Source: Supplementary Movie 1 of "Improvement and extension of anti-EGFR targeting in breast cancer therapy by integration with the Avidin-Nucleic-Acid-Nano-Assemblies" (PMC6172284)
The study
The authors attach cetuximab, an antibody against the receptor EGFR, to ANANAS, soft nanoparticles about 120 nm wide built from avidin and nucleic acid. They compare these with directly labelled or drug-linked cetuximab in human breast cancer cell lines and in mice.

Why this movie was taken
It compares the two forms of the antibody on live MDA-MB-231 cells, a triple-negative breast cancer line with high EGFR. Left panel: ANANAS-Atto488-cetux10 (nanoparticles with about 10 cetuximab each, 15 µg/mL). Right panel: cetux-Atto488 (labelled antibody alone, 15.1 µg/mL). Green is the Atto488 dye, whose brightness is not affected by local pH; blue is Hoechst (nuclei); grey is phase contrast. Cells sit in a flow chamber at 37 °C. The fluorescent sample flows in from 2 to 8 min (left) or 2 to 10 min (right), then dye-free medium keeps flowing to remove unbound material. Widefield microscope, 60x objective, one frame every 2 min, clock printed from 0 to 58 min. Scale bar 20 µm.

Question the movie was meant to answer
Where is the green signal on or in the cells over the hour, and does this differ between the nanoparticles and the antibody alone?

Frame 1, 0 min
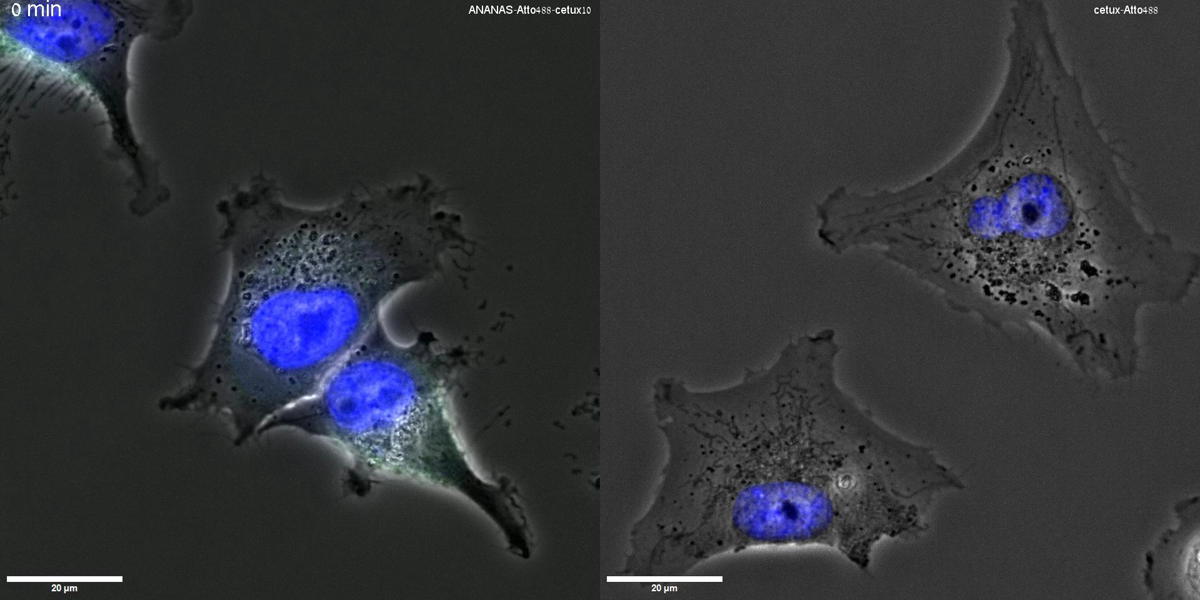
These MDA-MB-231 cells carry abundant EGFR across their plasma membrane, and the experiment is about to give that receptor two versions of the same ligand-blocking antibody. Cetuximab binds the EGFR ectodomain and keeps EGF out. A free antibody can bridge at most two receptors, whereas a particle displaying about ten could engage many at once. In other work, EGFR clustering promotes endocytosis, after which receptors recycle or move through endosomes to lysosomes. The movie therefore asks whether multivalency changes how long cetuximab stays at the surface and where it goes. Because Atto488 keeps its brightness in acidic compartments, signal there should not fade merely because of pH.

For now the cells are unexposed, since sample arrives only at 2 min. They are well spread and attached, with thin lamellae, tapered protrusions and, on the left, fibres that probably mark retracting edges. Phase-dense granules and vesicles crowd around the nuclei, probably including endosomes, lysosomes and lipid droplets, alongside thread-like organelles that are likely mitochondria. The antibody-side cells show no Atto488 signal at their edges. The nanoparticle-side cells have a faint diffuse haze around the nucleus and along some margins, most likely autofluorescence or display scaling, which sets a baseline rather than showing binding.

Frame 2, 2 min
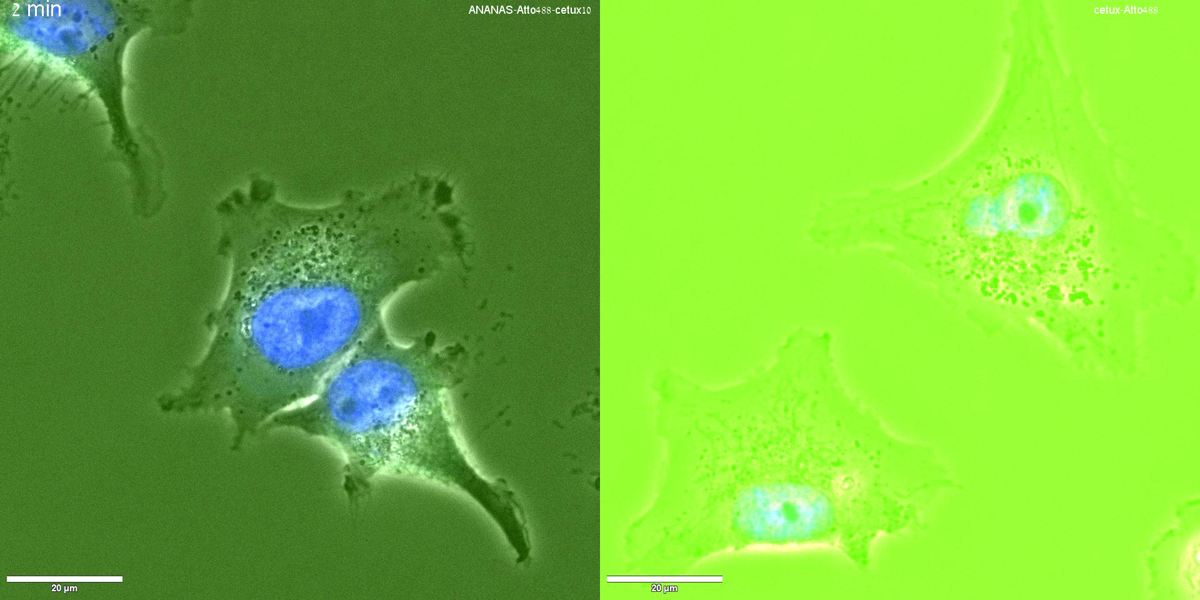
Both forms of cetuximab have now reached the cells, so EGFR is exposed to ligand, but binding cannot yet be judged. Atto488 fills the medium around and above the cells, and in widefield that unbound dye swamps any thin layer on the plasma membrane. The antibody side is nearly saturated and the nanoparticle side much dimmer. This probably reflects differences in dye content, arrival time or display scaling, and says nothing about how much has bound.

Neither set of cells shows a distinct fluorescent rim or new puncta, and the nanoparticle cells' perinuclear glow resembles their earlier baseline haze. At about 100 nM, free antibody is well above cetuximab's published affinity for EGFR, so receptors are probably filling within minutes. The particles diffuse more slowly, but could hold on through several receptors once they land.

The cells stay spread; only the ruffles at the nanoparticle cell's lamellar corners have shifted, which is ordinary edge activity. The washout should separate bound from free.

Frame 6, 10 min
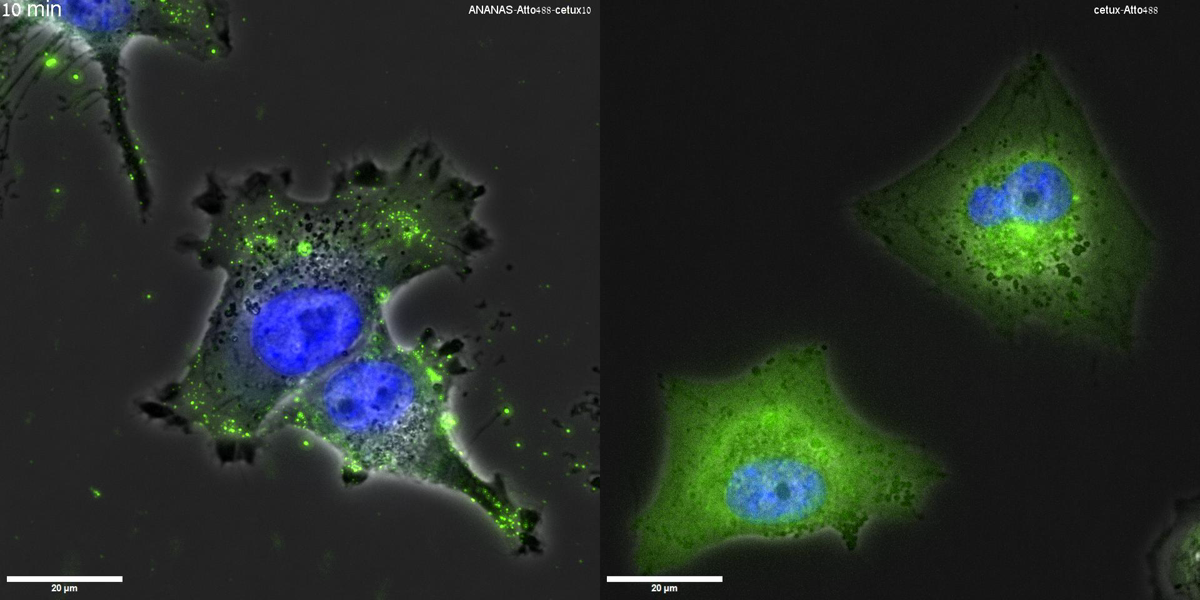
Washout now shows that both forms of cetuximab have stayed with the cells, but in different patterns. Nanoparticles were already in place at 8 min, as soon as their free fluorescence cleared, so about six minutes of exposure was enough. They sit as discrete puncta over the outer lamellae and along the tails, with few around the larger cell's nucleus. Most keep their places from 8 to 10 min, as expected if each is held by several EGFRs, though early endosomes in thin lamellae could look the same. Larger spots are probably clusters. Some particles also stick to cell-free substrate, so not every spot means receptor binding; but in the study's own control movie, particles without cetuximab leave almost nothing on MDA-MB-231 cells, so the antibody is probably what holds them.

Free antibody instead spreads over the whole cell, fitting many individually occupied receptors across the membrane. The upper cell's juxtanuclear zone is about three times brighter than its outer lamella, and the lower cell has a bright rim around its nucleus. Early uptake could do this, or simply membrane stacked over the thicker cell body in widefield.

The larger nanoparticle-side cell has more ruffles around its edge, while the upper antibody-side cell has drawn in its protrusions. EGFR engagement, flow or ordinary motility could explain either.

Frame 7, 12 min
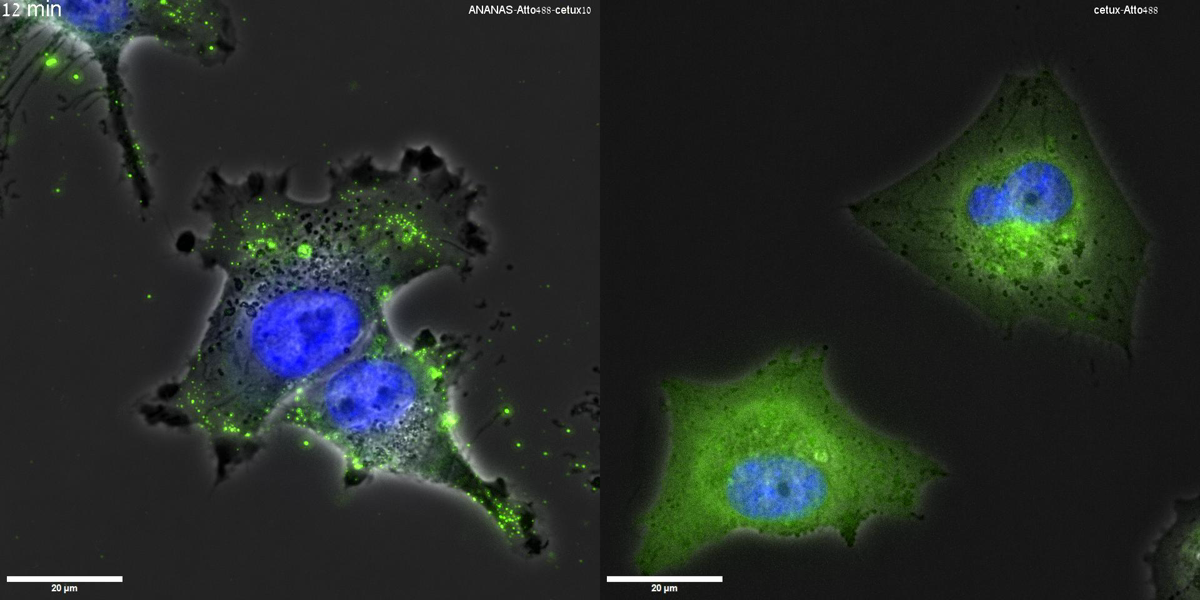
Both forms of cetuximab remain on the cells after two more minutes of washing, but neither is quite static. The nanoparticle puncta keep nearly the same arrangement, yet the two groups on the larger cell's upper lamella shift together by about 0.5 µm, the left one toward the nucleus and the other inward and sideways, while particles on bare substrate do not move. Slow rearward flow of membrane and actin carrying receptor-bound particles would do this, as would early endosome transport.

Free antibody dims by about a fifth in the upper cell and a seventh in the lower one. Some antibody held by a single arm, or residual dye, may be leaving, but a focus change could do the same, and the centre and lamella of the upper cell fade nearly in proportion. The upper cell's juxtanuclear signal stays patchy, with a small spot now distinct beside its nucleus, which leans toward some early uptake without ruling out stacked membrane.

The lower cell's ring beside the nucleus, about 2 µm across, is not new: a similar phase-bright ring was there before antibody arrived and can be followed inward with the shifting cell body. It is probably an older vacuole. Atto488 is slightly stronger there than around it, so antibody may lie on or over it. The lower cell's upper corner has become ragged, probably from local ruffling or retraction.

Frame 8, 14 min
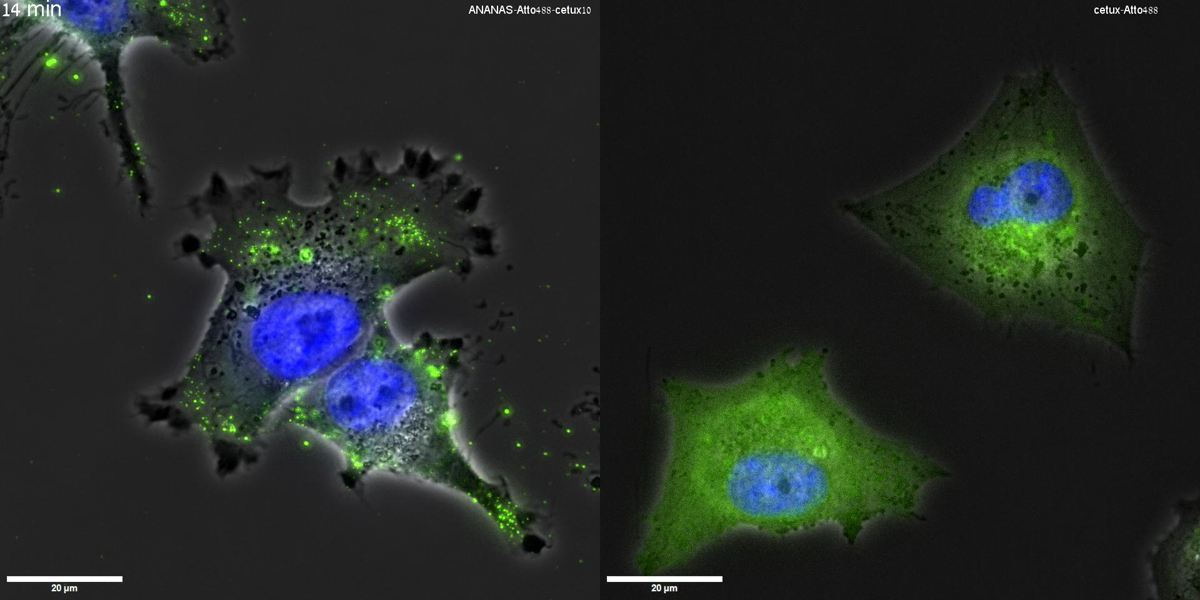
The nanoparticles on the larger cell keep creeping inward. The left group on its upper lamella moves about 0.8 µm toward the nucleus in two minutes and the other group about 0.35 µm, while particles on bare substrate stay fixed and those in the tail hardly move. The cell's margin has meanwhile reorganised into separate dark tufts, probably actin-rich ruffles, and it does not retreat with them. That fits rearward flow of receptor-bound particles beneath an advancing edge, or slow transport of early endosomes; puncta alone cannot tell these apart.

Free antibody still covers its cells broadly and dims slightly again. The ring beside the lower cell's nucleus persists, slightly less round and about 2 µm wide, still with a little more Atto488 than its surroundings, so antibody may line it or lie in membrane above it. The upper cell keeps its patchy juxtanuclear signal and the spot beside the nucleus without growth, so early uptake there remains likely but unproven. The ragged corner of the lower cell now has a small notch, probably local retraction between ruffles.

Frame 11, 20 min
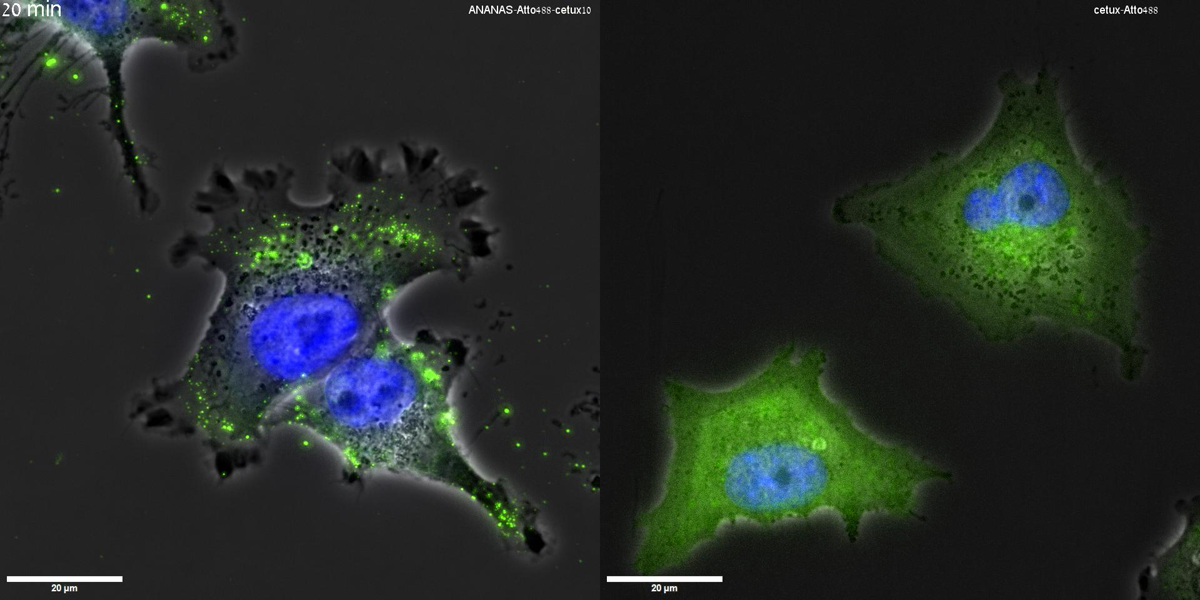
The nanoparticles go on gathering inward in the larger cell. The upper-lamella puncta now form a tighter band just outside the granule-rich perinuclear zone, while the ruffles in front stay spread. Each group has moved only about 1 µm since 14 min, more slowly than just before. Rearward flow of the membrane-actin layer could carry receptor-bound particles this way, as could early endosome transport, so internalisation is not yet shown. The smaller cell's tail cluster hardly moves, and particles on bare substrate stay fixed, which argues against stage drift.

Free antibody recovers brightness, mainly in the upper cell, by about a quarter. It cannot be new binding from the bulk, since no dye is being supplied, so the earlier dimming was at least partly a change of focus or cell shape. The upper cell's juxtanuclear excess is weakening relative to its lamella, and fewer sharp puncta stand out there, although a spot beside the nucleus and short streaks near the lower flank persist. The lower cell's ring is sharply outlined, as expected of a lasting vacuole. The upper cell pushes its lower-left lamella outward while its upper flanks draw in, leaving narrower protrusions. As it spreads, its thinning centre would account for some of the lost contrast.

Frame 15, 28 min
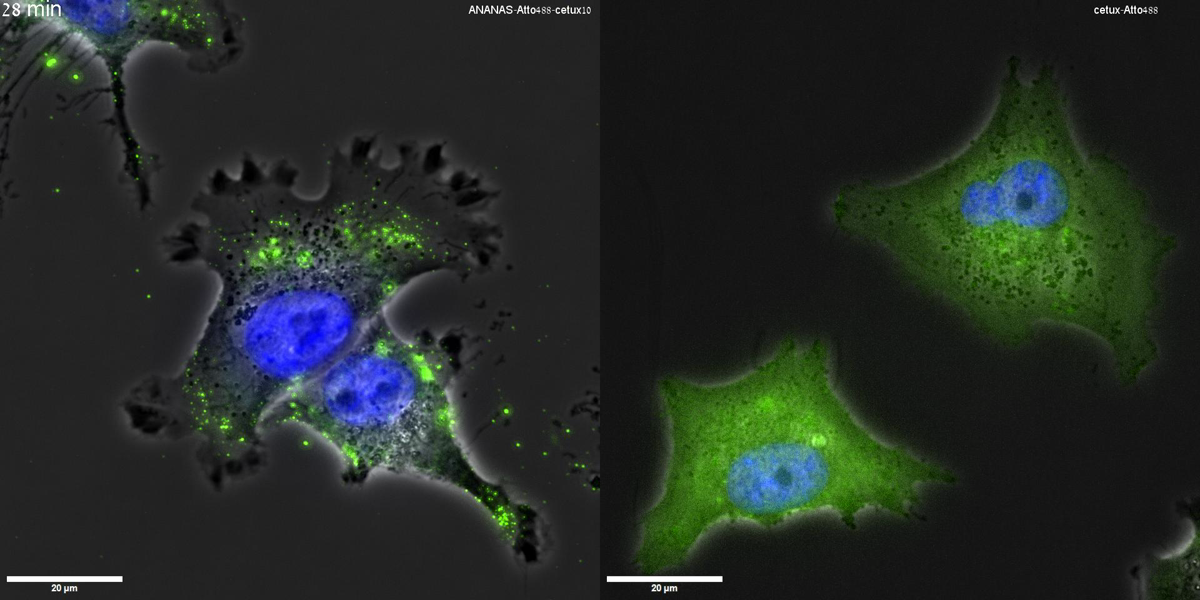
The nanoparticles condense further while free antibody spreads more evenly. In the larger nanoparticle cell, scattered puncta merge into fewer, bigger patches at the edge of the granule-rich zone, and the ruffled margin holds few particles. The left group has nearly stopped moving, whereas the other glides about 0.8 µm. The smaller cell's particles similarly merge into an elongated patch beside its nucleus. Endosome fusion or surface clustering of crosslinked EGFR could do this; widefield cannot separate them.

The upper antibody cell spreads a broad, thin lamella along its right flank, reversing the earlier drawing-in there, and its footprint grows by about a sixth. Its juxtanuclear excess falls to about twice the lamellar signal as it does so. This favours membrane stacked over a thick cell body for much of the early bright zone, since endosomes should not vanish when a cell flattens. The spot beside the nucleus, present since 12 min, remains, so some uptake is still likely. Bound cetuximab has not stopped protrusion.

The lower cell's bright perinuclear rim fades in the same way, leaving a persistent patch above the nucleus and a few small puncta. Its ring loses some of its hollow look, perhaps through a change of shape or focus.

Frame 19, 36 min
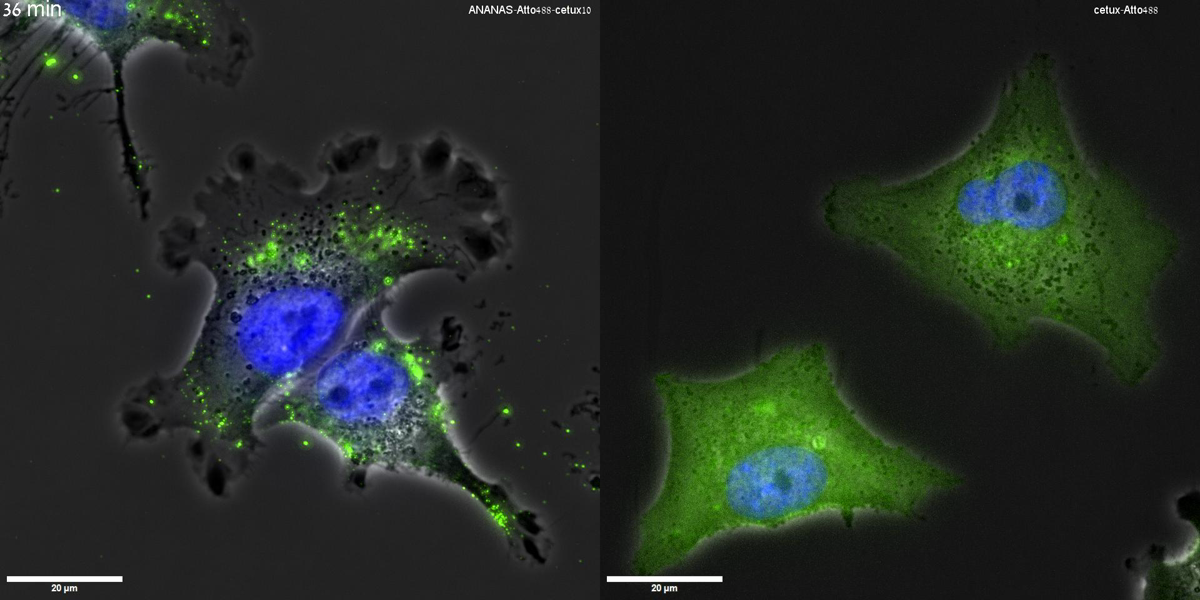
The nanoparticles' inward gathering has slowed on one side only. In the larger cell, the left patch moves about 0.5 µm in eight minutes, as little as in the previous eight, while the patch nearer the gap between the cells keeps gliding, by about 1.2 µm, and tightens. The ruffled margin pushes outward and stays nearly free of particles, so the cargo is not tracking the leading edge. The nucleus has begun to shift sideways too, so part of the glide may be the cell body translocating. That fits particles held in endosomes, but surface clusters anchored behind the lamella could look the same. The smaller cell's patch moves along with its nucleus, and its tail cluster begins to slip slightly toward the cell body.

Free antibody still mostly covers its cells smoothly, and the upper cell's juxtanuclear excess is at its lowest around 32 min, when the cell is most spread. A few small puncta below its nucleus become sharper by 36 min, adding to the case for modest uptake, although granules there also look crisper, so focus may contribute. The lower cell also shows faint puncta, more than at 20 min. Its ring is open again by 36 min, so it is a lasting vacuole whose outline varies with shape or focus. The upper cell also extends its left tip slightly.

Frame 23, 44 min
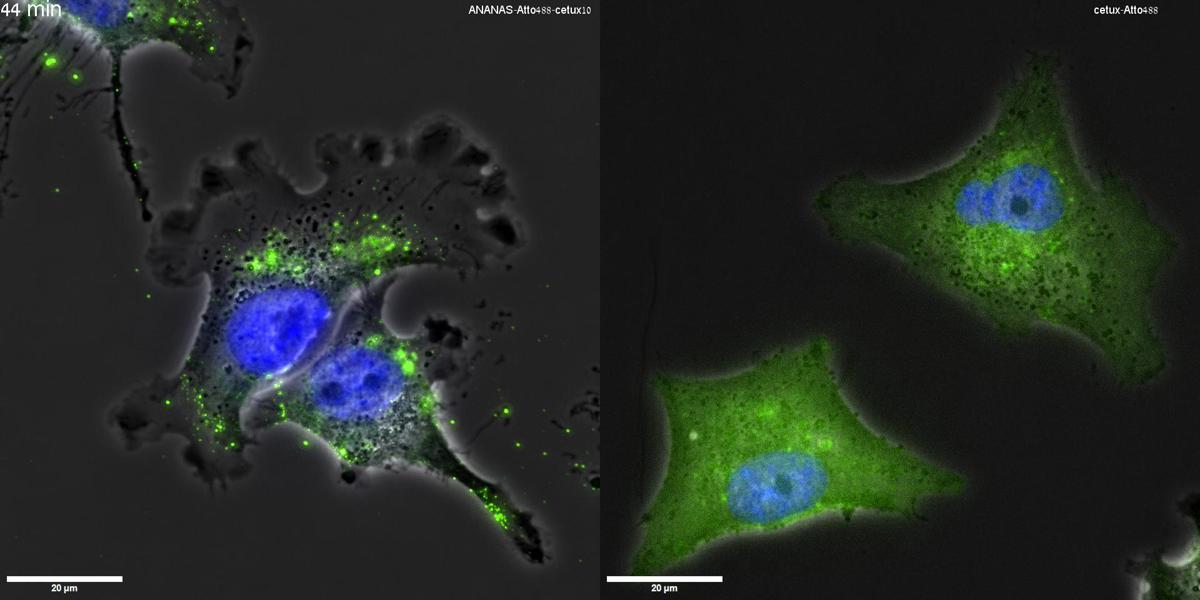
Free antibody in the upper cell is now collecting beside the nucleus as granules, which strengthens the case for uptake. Sharp puncta there more than double between 36 and 44 min, while the outer lamellae look relatively dimmer. This fits EGFR–cetuximab moving from the membrane into recycling or late endosomes. The cell has also begun to draw in, so thickening adds to the diffuse part of the contrast, but it would not by itself make separate puncta. The lower cell is still mostly membrane-like, yet its brighter puncta also increase, several of them near the ring.

A phase-bright spot appears at the lower cell's left margin at 42 min and by 46 min lies several micrometres further in, without obvious Atto488 enrichment. It is probably a fluid-filled macropinosome taken in from dye-free medium.

The nanoparticles move toward the nucleus again: in the larger cell both patches shift 1.2–1.5 µm relative to the fixed substrate particles, and the signal within 5 µm of a nucleus rises from about 47% to 53%. The nucleus is shifting as well, so cargo transport and movement of the cell body both contribute. The ruffled margin keeps remodelling and spreads toward the neighbouring tail. The smaller cell's patch becomes slightly more compact against the nucleus, and its tail cluster remains. Endosomes probably hold much of this cargo, but particles anchored at the surface remain possible.

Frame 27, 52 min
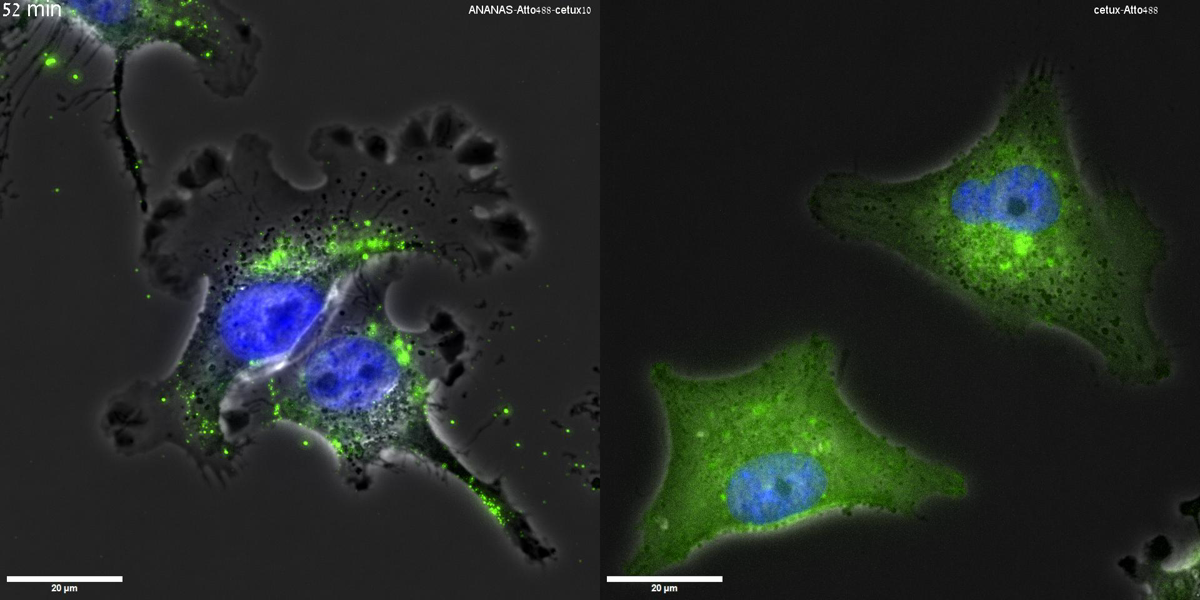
The upper antibody cell keeps concentrating free antibody beside its nucleus, the strongest sign yet of EGFR–cetuximab uptake. Granular signal there brightens from 46 min, and by 52 min a large spot sits against the nucleus while the outer lamellae dim. Endosomes converging or fusing along microtubules could produce this. The cell's footprint has shrunk by nearly a tenth since 44 min and its left arm has narrowed, so thickening of the cell body contributes to the diffuse part.

The lower cell is taking up antibody too, with more and brighter puncta scattered around its nucleus over a still membrane-like signal. Its first phase-bright spot stays where it stopped near the left flank, and another appears near the lower corner by 52 min, after a dark ruffle formed at that margin at 48 min. Both are phase-bright and poor in Atto488, which fits macropinocytosis of dye-free medium.

In the larger nanoparticle cell, the patch near the gap glides about 1 µm and flattens into a band along that concave edge, while the left patch barely moves inward. Contractile actin there may compress endosomes or surface clusters alike. The smaller cell's patch travels with its nucleus, and its tail cluster slips about 1.6 µm toward the cell body.

